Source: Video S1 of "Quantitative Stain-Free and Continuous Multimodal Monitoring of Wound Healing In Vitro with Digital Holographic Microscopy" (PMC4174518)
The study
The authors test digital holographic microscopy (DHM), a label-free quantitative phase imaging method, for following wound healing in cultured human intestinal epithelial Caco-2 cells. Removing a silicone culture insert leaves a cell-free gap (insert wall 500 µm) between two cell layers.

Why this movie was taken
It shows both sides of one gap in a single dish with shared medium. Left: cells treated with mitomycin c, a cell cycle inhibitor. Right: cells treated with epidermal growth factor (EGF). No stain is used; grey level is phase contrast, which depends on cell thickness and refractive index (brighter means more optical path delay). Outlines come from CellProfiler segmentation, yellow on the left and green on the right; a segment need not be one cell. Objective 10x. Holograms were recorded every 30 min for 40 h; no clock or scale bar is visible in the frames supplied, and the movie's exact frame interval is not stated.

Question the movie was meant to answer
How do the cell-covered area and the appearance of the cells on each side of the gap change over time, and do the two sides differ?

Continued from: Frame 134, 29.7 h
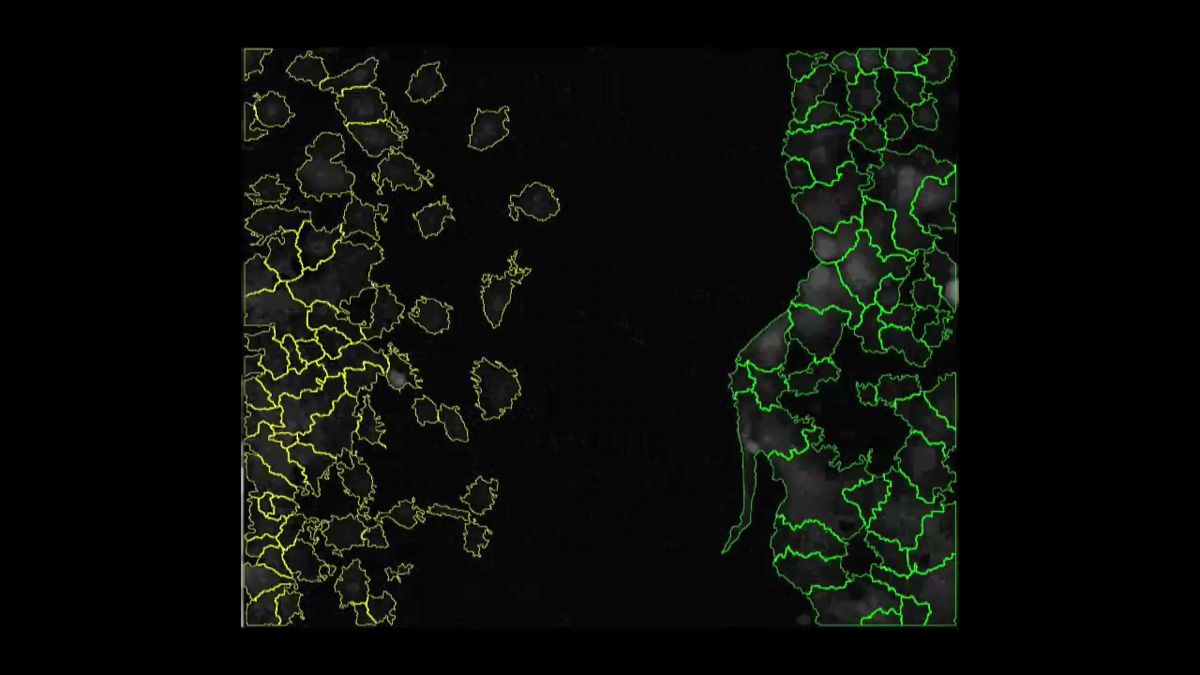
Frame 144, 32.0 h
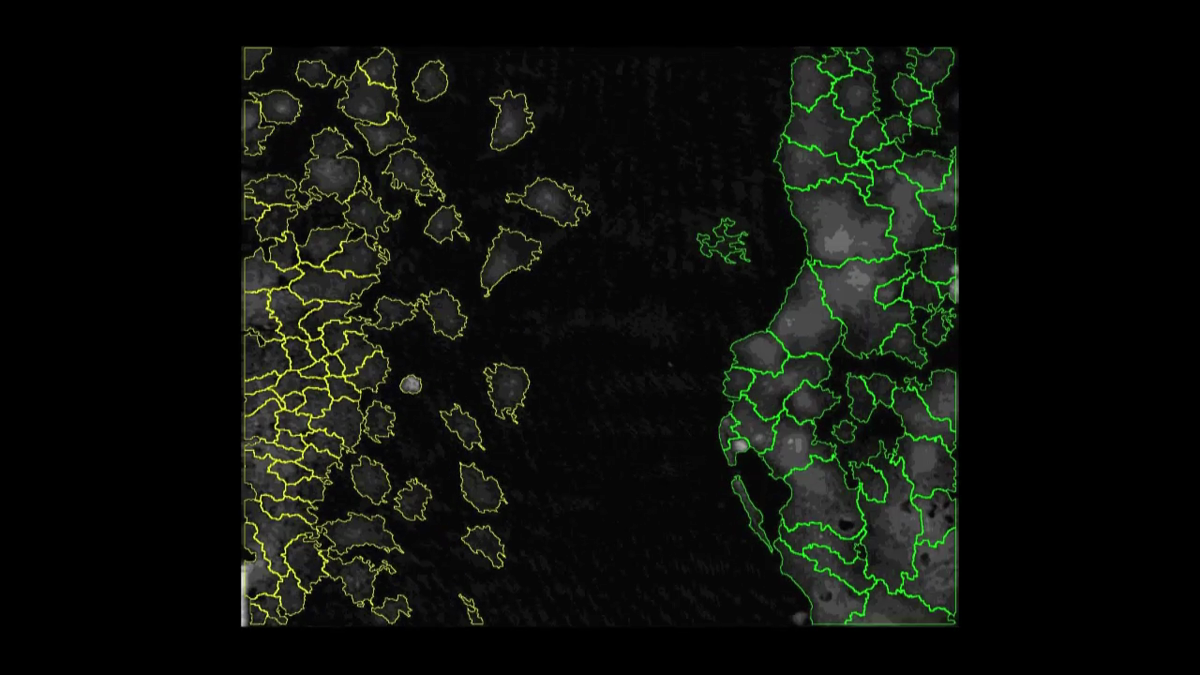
The EGF-treated sheet changes contacts at its edge while resealing behind it. The slender cell keeps swinging inward until, by 31.3 h, its free tip reaches the lower front and it bridges the notch between two parts of the margin. At 32.0 h a dark break separates its upper end from the old partner while the lower end keeps contact; that contact has either been released or been stretched too thin to detect. Contraction along the body, once the tip had found a new adhesion, could load the older contact in this way. A small compact body persists near the break, its identity unclear. The internal space shrinks to a bounded pocket by 31.3 h in a similarly dim display, though the cleft above stays open.

The body of the foremost mitomycin-treated leader moves only about 10 µm, while its leading edge extends some 30 µm, so it is mainly spreading forward. It nearly touches its upper neighbour at 31.3 h, then they separate. The strand behind a lower leader vanishes by 30.2 h, fitting tail release. The rounded cell is compact and isolated again, so its earlier ragged outline was not lasting spreading.

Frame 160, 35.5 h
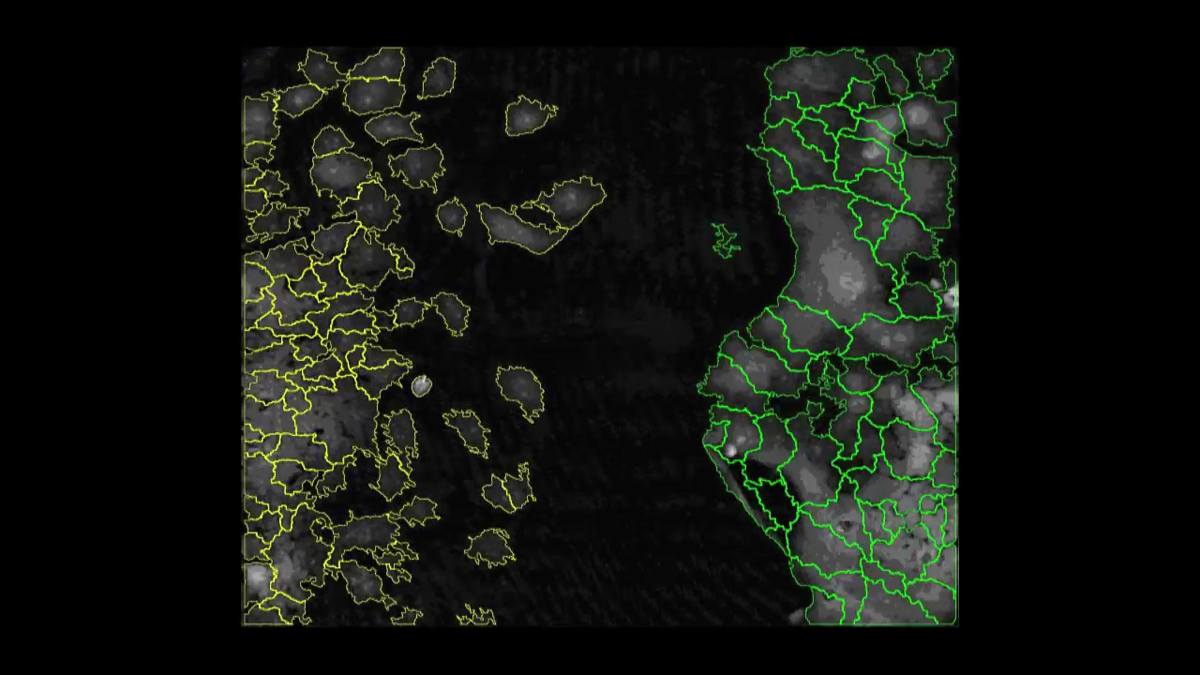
The EGF-treated sheet keeps its marginal bridge and makes a modest, uneven advance. The slender cell again spans the notch by 32.6 h and still does at 35.5 h; its apparently free lower end in the dim display at 34.4 h continues as a faint strand. The projecting margin beside it gains about 15 µm gradually, while the uppermost front gains about 25 µm, mostly after 33.7 h. The lower front, in contrast, starts to draw back, by about 15 µm at bridge level, so the sheet advances and retreats at once. Between the advancing parts, two thick mounds merge into a broad patch with a smooth, concave edge, fitting tension along the margin. Thin cells extend into the internal pocket, narrowing but not sealing it, as taller cells crowd behind.

Two mitomycin-treated leaders meet by 34.4 h: the lower swings toward the upper, leaving a faint strand, probably a retraction fibre. They still touch at 35.5 h, longer than before, perhaps through new junctions. Another leader is outlined in two parts, without visible mitotic rounding, so division is unproven.

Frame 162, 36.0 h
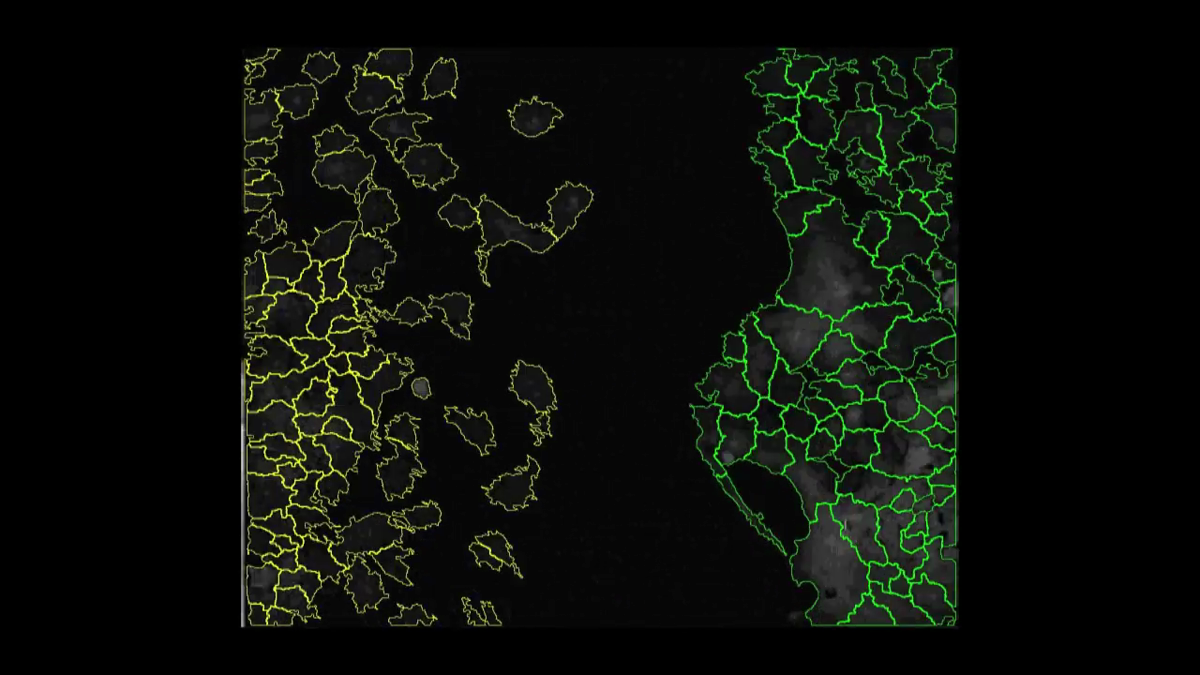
The EGF-treated sheet appears to be sealing its internal pocket while keeping its marginal bridge. Between 35.8 and 36.0 h, closely abutting outlines fill most of the pocket. Darkening alone would not produce this, so thin cells have probably spread in and met, but their phase signal is too weak to prove closed junctions. The slender cell now frames a clean, cell-free window against the sheet, so the patches outlined there earlier were probably background. The margin cell at its upper end reaches only about 5–10 µm farther out, with contact intact, while the lower front opposite draws back by a similar amount, so the two parts of the margin keep moving apart under the bridge. The tall upper mounds no longer stand out although the broad patch beside the concave edge still does, suggesting genuine flattening beyond the display dimming.

The paired mitomycin-treated leaders remain joined, and a third cell spreads forward to touch them, while the middle cell extends a tail-like process. The foremost cell's body holds its place; its outline shrinks slightly at the leading side, which the dimmer display can explain. The leader outlined in two parts is single again, so that was segmentation, not division.

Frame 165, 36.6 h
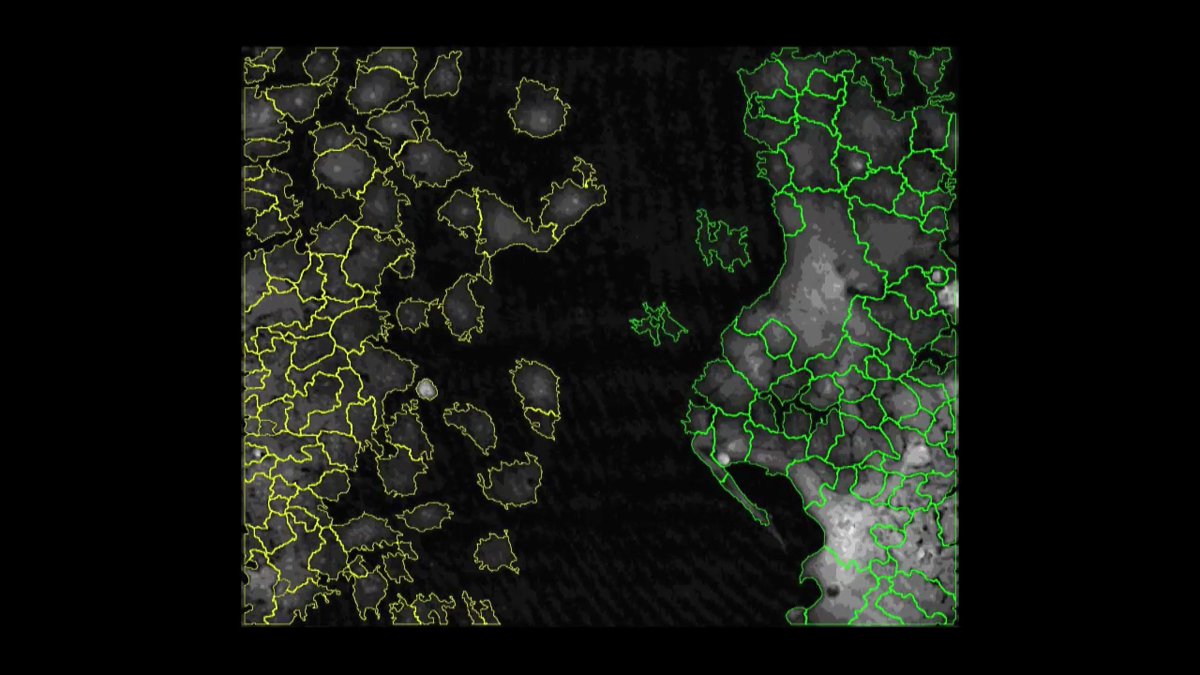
The EGF-treated sheet loses its marginal bridge between 36.4 and 36.6 h, after no visible change before that. The slender cell still holds the projecting margin at its upper end, but its lower end now tapers to a fine strand ending on bare substrate. The brighter display should reveal faint contacts, so release is probably genuine, though an even thinner link remains possible. The lower front opposite draws back another 10–20 µm as it thickens. It was already retreating while the bridge was intact, so its own contraction is the simpler explanation; it may have pulled the bridge free, and recoil could add to it. Higher up, cells spread across the corner below the concave edge, smoothing it into one continuous front. Phase signal now fills most of the internal pocket, strengthening the sealing interpretation, although narrow dark slits remain.

Mitomycin-treated leaders stay linked: the foremost extends a ragged protrusion, while a follower spreads up to meet the middle cell's tail, forming a chain of four. A lower leader loses its tail despite the brighter display, fitting rear retraction. No division is evident on this side, and the reappearing mid-gap outlines remain probable background.

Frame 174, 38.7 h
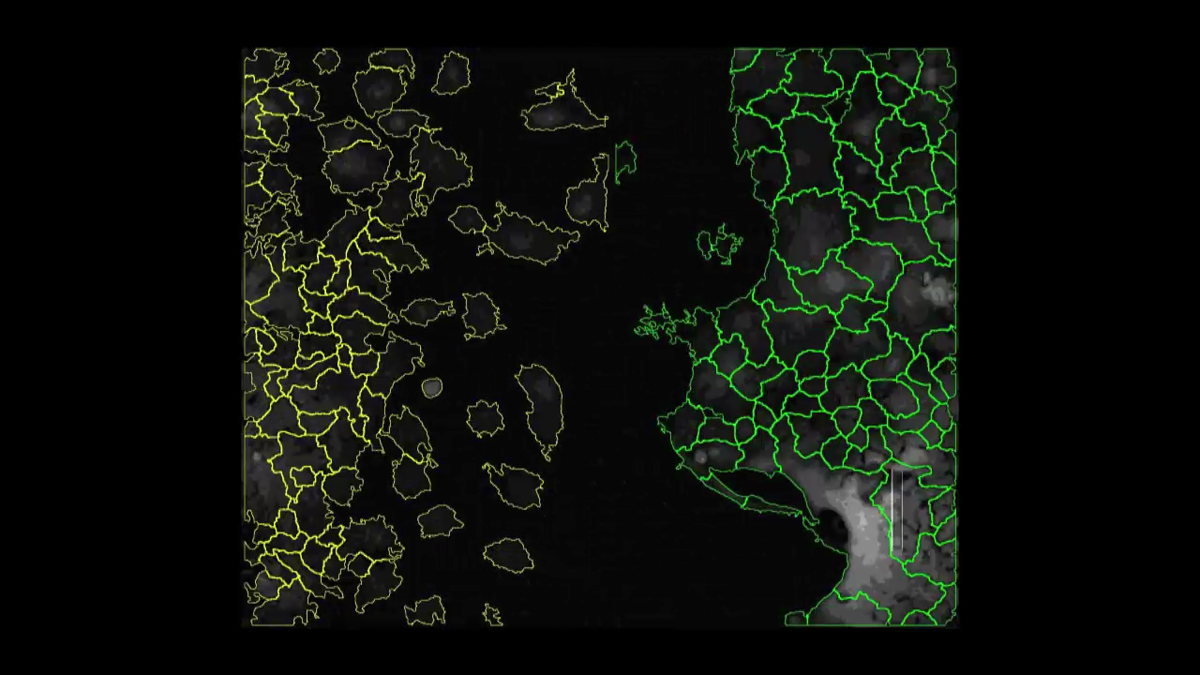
The EGF-treated sheet restores its marginal bridge. By 37.1 h the slender cell's freed lower end has swung inward onto the shoulder of the lower front, and contact lasts through 38.7 h. The release at 36.6 h was therefore brief, fitting rapid adhesion turnover. The window behind the bridge narrows, reopens at 38.0 h and never seals. Below it, the thick lower mass condenses into a tall, smooth-edged column by 38.4 h and draws back roughly 25–35 µm, suggesting contraction. The projecting margin advances about 20 µm over the same time. The internal break fills by 37.3 h, opens as a slit at 38.0 h, then narrows again, so its junctions are probably still weak. The dim final display, dominated by artefactual bars, cannot show whether it closes.

The mitomycin-treated chain comes apart: the fourth cell's tail contact is gone by 37.1 h, and the foremost cell detaches by 38.4 h. Its junctions were transient, and no division is evident.

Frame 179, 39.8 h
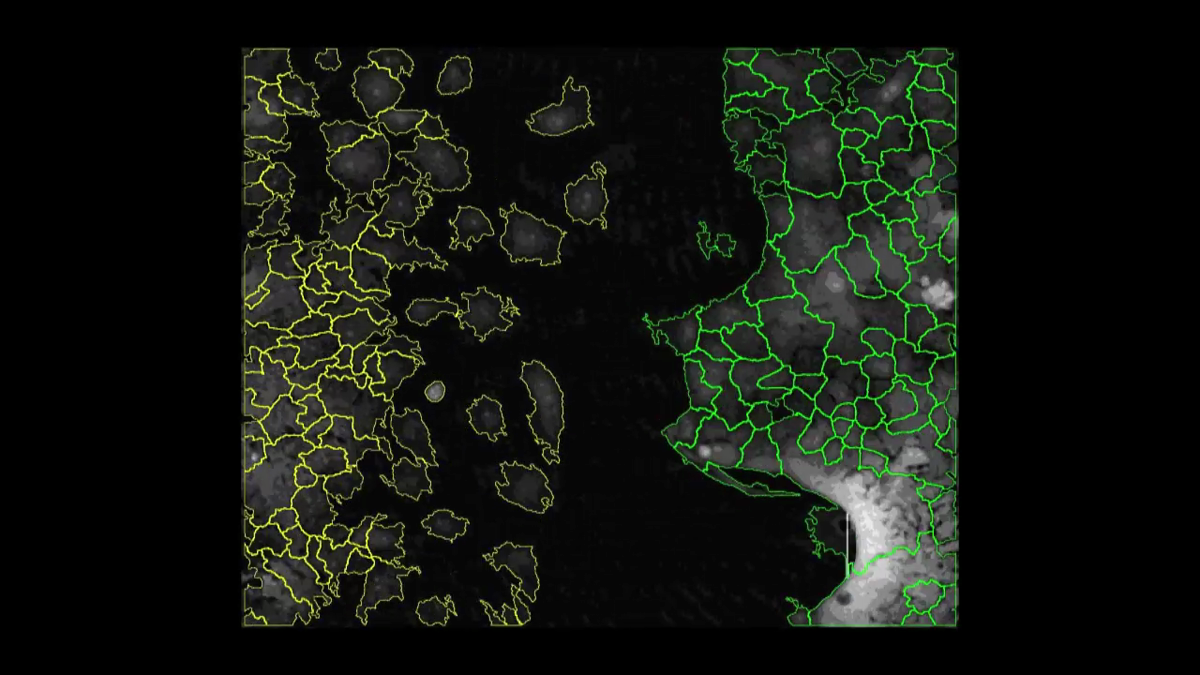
The EGF-treated sheet loses its marginal bridge again. By 39.3 h the slender cell's lower end tapers freely into the gap despite a brighter display, and by 39.8 h it has swung inward to lie almost against the sheet, its upper contact intact. Repeated attachment and release fit rapid adhesion turnover. The tall lower mass draws back a little further, leaving a smooth, concave edge, probably through contraction, while its extra brightness is partly display rescaling. The patch outlined beside it is mostly dark, so probably background. Deeper in, phase signal and abutting outlines largely fill the former break, but dark crevices leave sealing unproven.

The middle mitomycin-treated leader rounds up and parts from its companions by 39.8 h, again showing transient contacts. A lower cell elongates, and the rounded cell stays compact.

Near 40 h the gap remains open: mitomycin-treated cells have dispersed by individual crawling ahead of a spreading layer, while EGF-treated cells hold a mostly cohesive but mechanically unstable front. Unequal starts still prevent attributing all of this to treatment.

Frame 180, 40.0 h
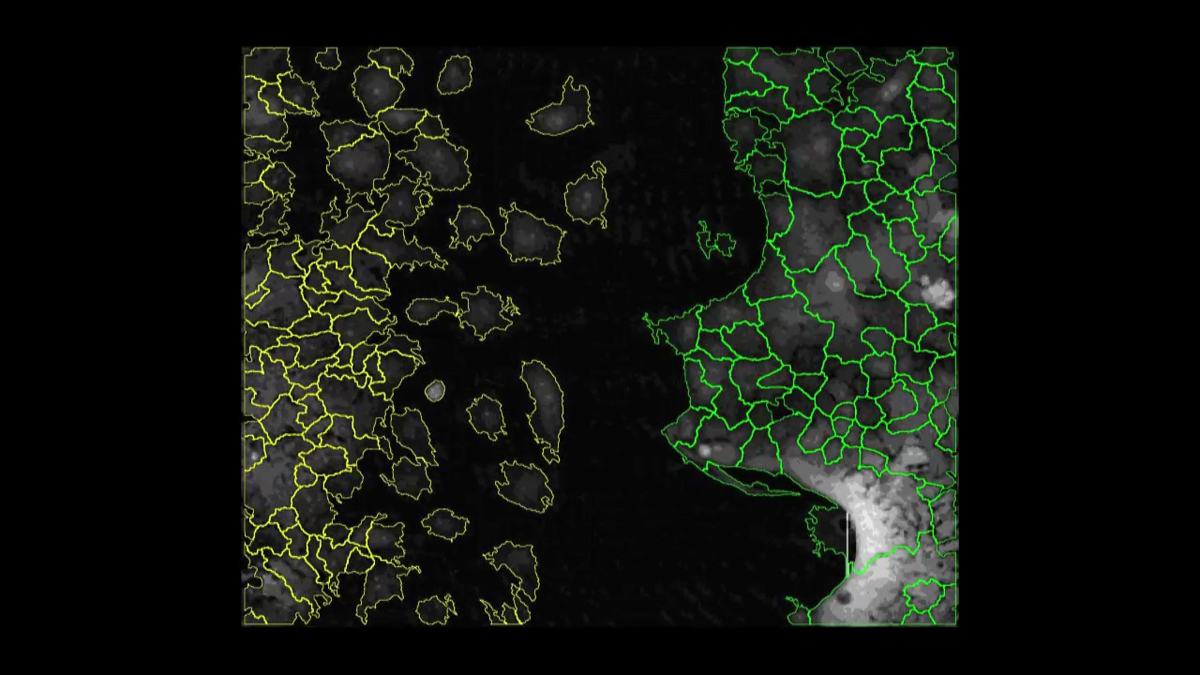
Neither cell population visibly changes between 39.8 and 40.0 h. The slender EGF-treated cell still lies against the sheet, attached only at its upper end, the tall lower mass keeps its concave edge, and the mitomycin-treated leaders, including the rounded-up middle one, hold their shapes and positions. This does not show that migration has stopped: holograms were taken every 30 min, so both frames probably show the same recording.

For the same reason, changes I placed within about 0.2 h, such as the bridge release between 36.4 and 36.6 h, could have taken up to roughly half an hour, and they do not establish abrupt recoil or snapping.

The movie therefore ends with the gap open, the mitomycin-treated cells scattered ahead of their layer and the EGF-treated cells mostly joined behind an uneven front.

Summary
Caco-2 cells freed from the insert wall close the gap by crawling, spreading and exchanging height for area, while cell contacts decide whether they advance singly or together. At 0 h, thin, sparse mitomycin-treated cells face a thicker, more continuous EGF-treated band. Mitomycin-treated leaders move first and separate from about 6.5 h. By 40.0 h the foremost are roughly 250 µm from the starting edge, ahead of a layer that fills in behind without visible division, probably by spreading and arrival from outside the field. EGF-treated mounds flatten, and a thin lower lamella, out by 14.5 h, is filled by thicker cells into a convex front by 19.9 h. Several EGF-treated cells round up, split into pairs and flatten, probably dividing. Internal breaks open at 25–30 h and largely fill by 36–40 h, while the projecting margin reaches about 200 µm. From about 32 h the lower front draws back and thickens into a tall, concave-edged mass. Actomyosin contraction and E-cadherin junction turnover probably underlie these changes. The gap remains open.

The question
The movie answers partly. Outlined cell area roughly doubles on both sides from 0.0 to 40.0 h, and the sides clearly differ. Mitomycin-treated cells stay thin and send isolated cells ahead of a filling layer. EGF-treated cells stay mostly joined, with mounds, internal breaks and an uneven front (29.7, 36.0, 40.0 h). The foremost mitomycin-treated cells travel farther, but the EGF-treated side gains more continuous cover in its upper and middle parts. Round-then-paired cells recur only on the EGF-treated side (5.6, 14.5, 19.0, 19.9 h), as expected if mitomycin blocks the cell cycle. The study's pseudo-3D movie, apparently of another field, also starts with a thicker EGF-treated band, which advances as a joined front while the mitomycin-treated side stays lower and patchier. None of this can be assigned to treatment alone: starting densities differ, medium is shared and neither movie has an untreated control. Rescaled grey levels, missed thin cells and background outlines make exact areas and thickness trends unreliable.

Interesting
1. EGF-treated cells give division-like sequences, the clearest at 18.3–19.9 h, when one round cell becomes two and its neighbour follows. The sequence is clear, mitosis very probable, dependence on EGF untested. Test with a DNA dye, EdU and an untreated gap.

2. The lower EGF-treated front advances about 80 µm by 19.9 h, then retreats almost to its starting line by 40.0 h while thickening. The retreat starts while the marginal bridge is intact, so contraction outcompeting adhesion is more likely than recoil. Test with traction force microscopy, blebbistatin and a myosin reporter.

3. A slender EGF-treated margin cell repeatedly swings, bridges a notch (36.0 h) and releases (40.0 h), usually keeping one contact. It could transmit tension along the margin or guide closure. The behaviour is clear, its function a guess. Test with E-cadherin and actin reporters, faster imaging and laser ablation of the cell.

4. One rounded mitomycin-side body stays compact for 40 h yet shifts about 110 µm, keeping near the spreading layer. Ordinary mitosis is very unlikely. It could be a dead or weakly attached cell moved by neighbours, or a slowly crawling arrested one; I cannot choose. Test with viability and DNA dyes plus confocal stacks.

